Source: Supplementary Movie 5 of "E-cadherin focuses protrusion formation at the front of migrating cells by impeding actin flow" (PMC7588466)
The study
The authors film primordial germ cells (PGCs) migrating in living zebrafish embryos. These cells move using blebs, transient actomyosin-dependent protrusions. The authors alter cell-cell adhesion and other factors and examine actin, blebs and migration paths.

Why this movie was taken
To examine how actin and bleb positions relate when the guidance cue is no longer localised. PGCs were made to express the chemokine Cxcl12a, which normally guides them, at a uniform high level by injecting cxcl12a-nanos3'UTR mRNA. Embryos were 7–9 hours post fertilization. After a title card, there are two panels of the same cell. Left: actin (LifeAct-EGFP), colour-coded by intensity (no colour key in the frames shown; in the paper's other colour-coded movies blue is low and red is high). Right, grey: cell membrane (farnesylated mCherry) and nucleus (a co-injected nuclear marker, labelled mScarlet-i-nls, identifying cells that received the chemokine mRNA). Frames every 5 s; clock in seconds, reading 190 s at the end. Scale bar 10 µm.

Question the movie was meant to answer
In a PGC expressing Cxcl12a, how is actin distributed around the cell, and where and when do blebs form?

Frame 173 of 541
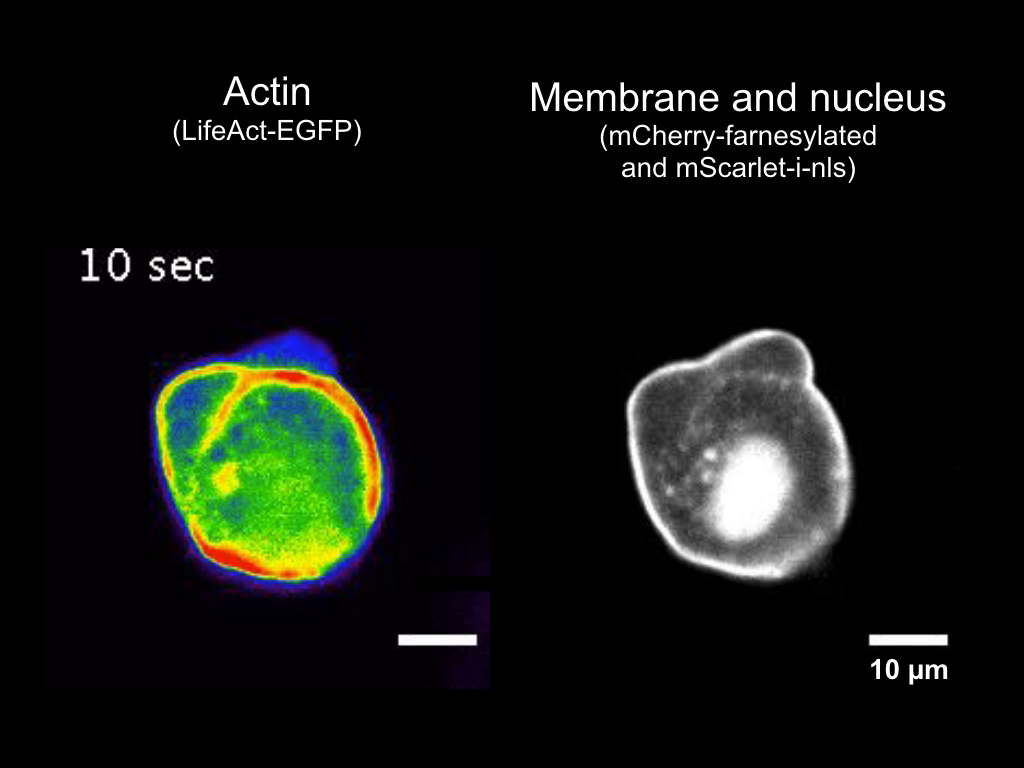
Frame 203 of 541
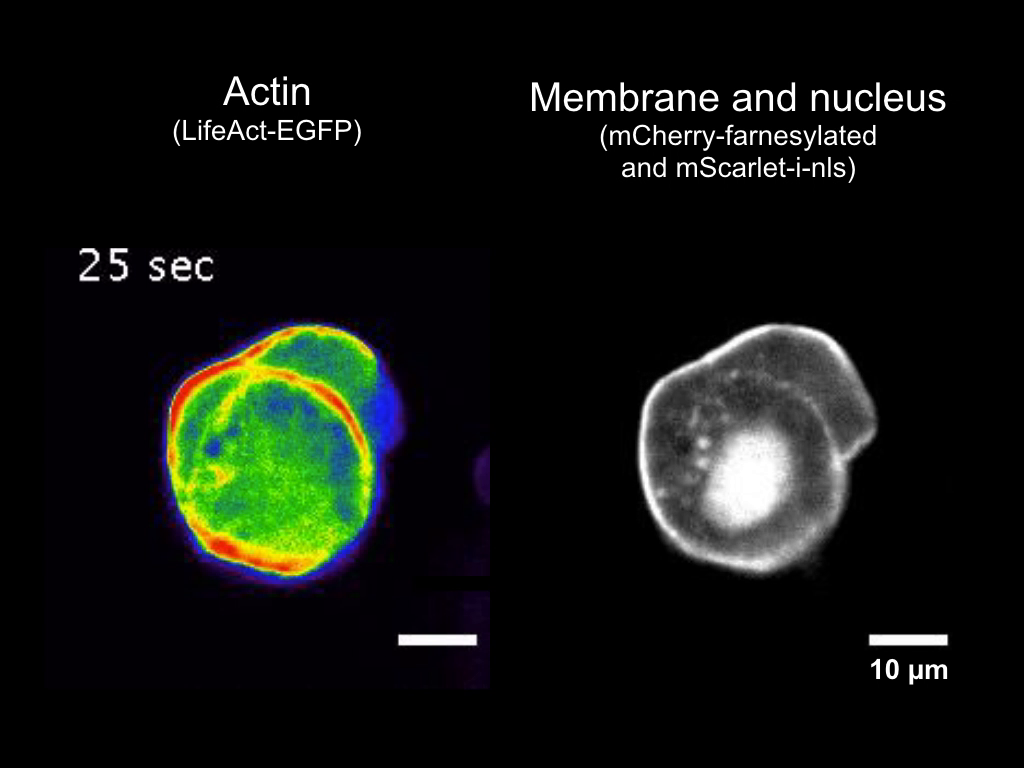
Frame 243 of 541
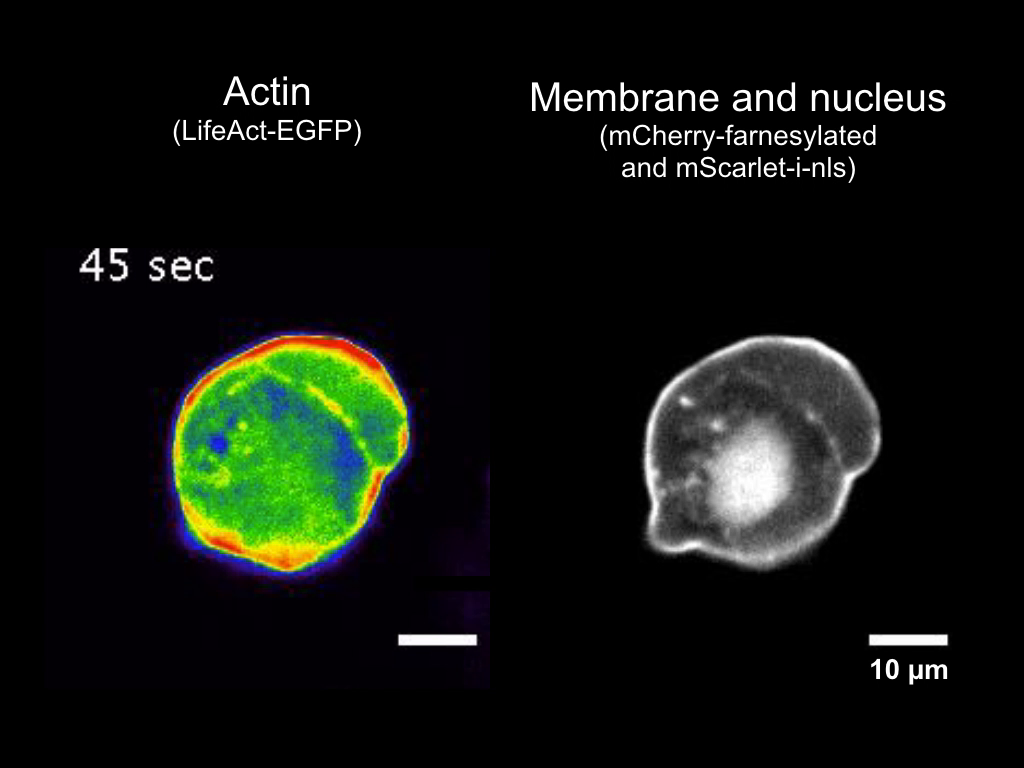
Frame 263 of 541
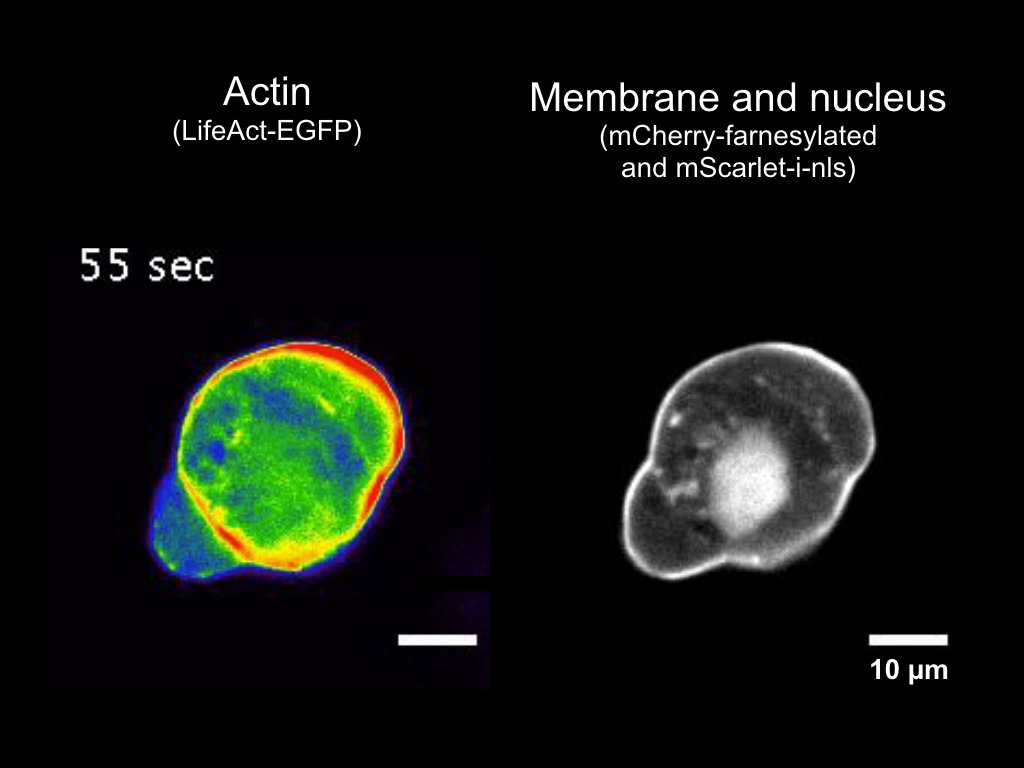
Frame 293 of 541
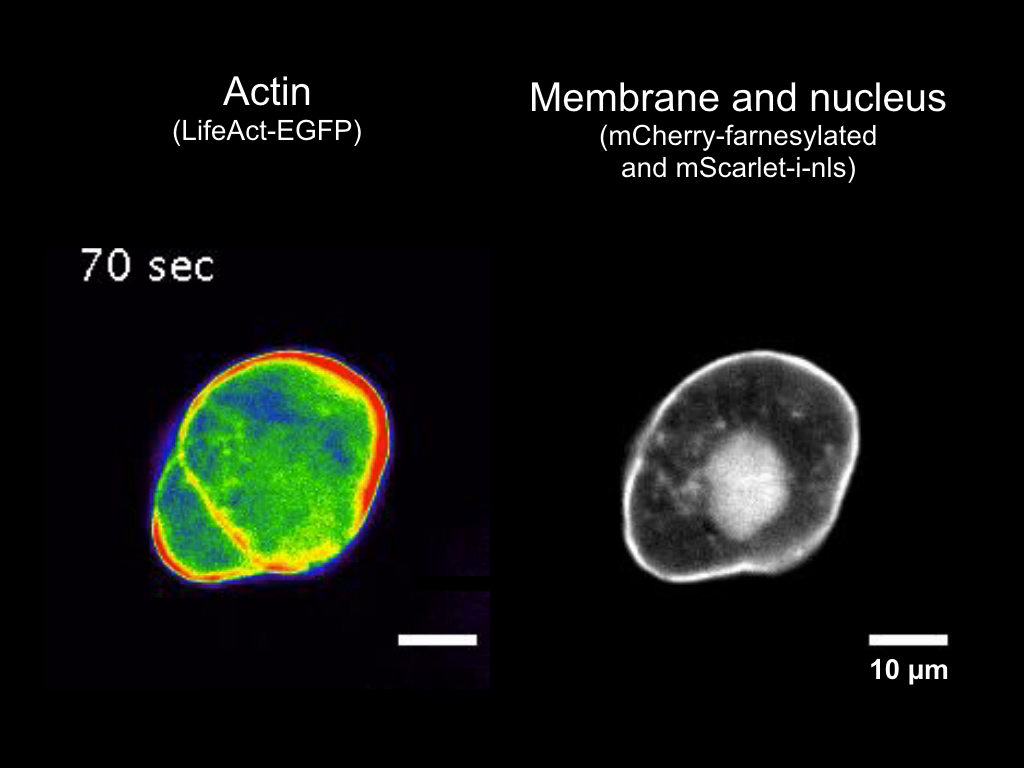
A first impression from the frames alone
Membrane-marker signal stays along the old cortex after the bleb has lifted, then becomes dotted. Seen in the grey panel: a thin line follows the old cell edge beneath the second bleb (10-45 s), the fourth bleb (85-95 s) and the last small bleb (190 s). Under the second bleb it becomes fainter and spotted as the LifeAct band breaks up. If the plasma membrane simply detached, a farnesylated membrane marker should leave with it. Possible explanations are membrane folds or tethers left on the cortex, vesicles or ER bound to it, or membrane invaginations feeding the bleb; other work in zebrafish germ cells reports that surface invaginations supply bleb membrane. Torn membrane remnants would be a new type of debris to recycle. Bleed-through of EGFP, or out-of-focus membrane at the bleb neck, could also produce the line.

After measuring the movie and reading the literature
Blebs leave membrane signal on the old cortex
When a bleb balloons off a fish germ cell, some membrane-marker signal can stay for 20-50 seconds as a thin beaded line on the old cell edge inside the bleb; it is not simple colour bleed-through, and it resembles membrane invaginations already described at bleb bases in cultured cells.

When a bleb forms, the plasma membrane is expected to peel off the actin cortex. No z-stack, electron microscopy, organelle marker or LifeAct-only control exists here, so what follows identifies a signal, not a structure.

The first reader's line is real. On the old cortex left inside the bleb, membrane marker stands 20-36 display units above its flanks under the second bleb (10-45 s), 32-34 under the fourth (85-95 s) and 44 under the last; displaced copies of the same measurement do not show it. That is a clear line at 3 of 6 measurable bleb bases in one cell; the other three are weak. It appears within 5 s of lifting and reaches the neck. Dots are present from the start. Beading increases in one of two lines followed; the other simply fades.

Bleed-through of EGFP was the main worry. Red is not a constant fraction of green: in Supplementary Movie 6 the ratio runs from 0.46 under a fresh bleb to 0.14-0.18 later, and near zero on an inner actin strand. A small contribution remains possible, since red and green correlate along the second bleb's line. In that movie the line occurs in 2 of 3 cells, the e-cadherin morphant and the dominant-negative cell; the control cell shows no clear line by eye. It is therefore not limited to apolar cells.

The best fit, inferred, is membrane folds or tubules on the residual cortex. Cultured cells have them: membrane dyes mark an intermittent line at the bleb base, and correlative electron microscopy shows tubules continuous with the surface. Blurred neck membrane or internal membranes gathered on the cortex are not excluded. Torn membrane debris has no support beyond the dots.

A check made after my first draft removed its boldest point. I had proposed that the line vanishes with the old cortex while the bleb stays out. The bleb edge is in fact already moving back as the line disappears in both blebs measured, and the line can go while LifeAct remains. This brings the finding closer to the published structures, which disappear at retraction.

The source paper does not discuss the line, though it is visible in Supplementary Fig. 7b at 45 and 90 s. The germ-cell invagination paper could not be opened, so an earlier sighting in these cells is possible. What remains is a modest one: a probable in vivo example, in germ cells, of a known kind of structure. Fast 3D imaging with an outer-leaflet dye and an ER marker would decide it.

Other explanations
1. EGFP bleed-through (about 4% as the whole explanation; partial contribution not excluded). Test run: is red a constant fraction of green? No. Movie 6: 0.46 under a fresh bleb, 0.14-0.18 later with green prominence 105 to 89-120, -0.03 to 0.08 on an inner strand. Movie 5: B2 red stays 20-36 while hue-derived (ordinal) green halves; B4 loses red by 115 s with green still at 0.14. Against this reading: red and green correlate along B2 (r 0.4-0.7); B4 shows no such correlation (-0.4 to 0.2). 488 and 561 nm had separate exposures.

2. Out-of-focus neck membrane (about 13%). For: varies between blebs; some blebs enter from out of focus. Against: thin, beaded, dots stay as the bleb spreads. The deciding z-stack does not exist.

3. ER or endosomes on the old cortex (about 13%). For: labelled granules exist. Against: appears within one interval and reaches the neck. No organelle marker.

4. Truly torn-off membrane remnants (about 5%). Dots fit; scission is not seen.

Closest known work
PMC13213987 (Maekawa et al., PNAS 2026; opened in part). Same: intermittent membrane-dye signal at the bleb base from onset of expansion, several probes and cell lines, residual LifeAct cortex alongside, occasional fragmentation, disappearance during retraction; CLEM shows tubules continuous with the plasma membrane. Differs: cultured mammalian cells; zebrafish PGCs only as background in the passages read. Left as new: the same kind of signal in zebrafish PGCs in the embryo.

PMC5939956 (Goudarzi et al. 2017; tried, not in the collection): PGC invaginations that unfold to supply blebs, as cited in PMC13213987. Could already show this signal; unchecked.
PMC2242777 (Charras 2008; not in the collection): unchecked.
PMC6391022 (keyword read): PGC bleb fluid flow; only a citation of Goudarzi matched.

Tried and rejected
Withdrawn claim: the line is lost as the old cortex disassembles while the bleb stays out. Against it: the bleb edge is already moving back as the line goes in B2 and B4; B4 red reaches 3 at 115 s with green still 0.14, B3 red reaches 1 at 80 s with green 0.15; in Movie 6 red falls from 48 to 12 with little loss of green. Only B4's early fall (34 to 22, 95-105 s) precedes shortening.

Also: 'absent at Movie 6 base C' narrowed, because 1 of 3 frames gives 13 (s.d. 3). 'Absent in B3/B5' softened to weak. The wrong registration and rim-following traces were replaced. B5 at 135-140 s and B4 at 120 s unreliable. Scale bar not re-measured, so distances are in pixels. The a check ray for B2 and B4 follows one direction only.

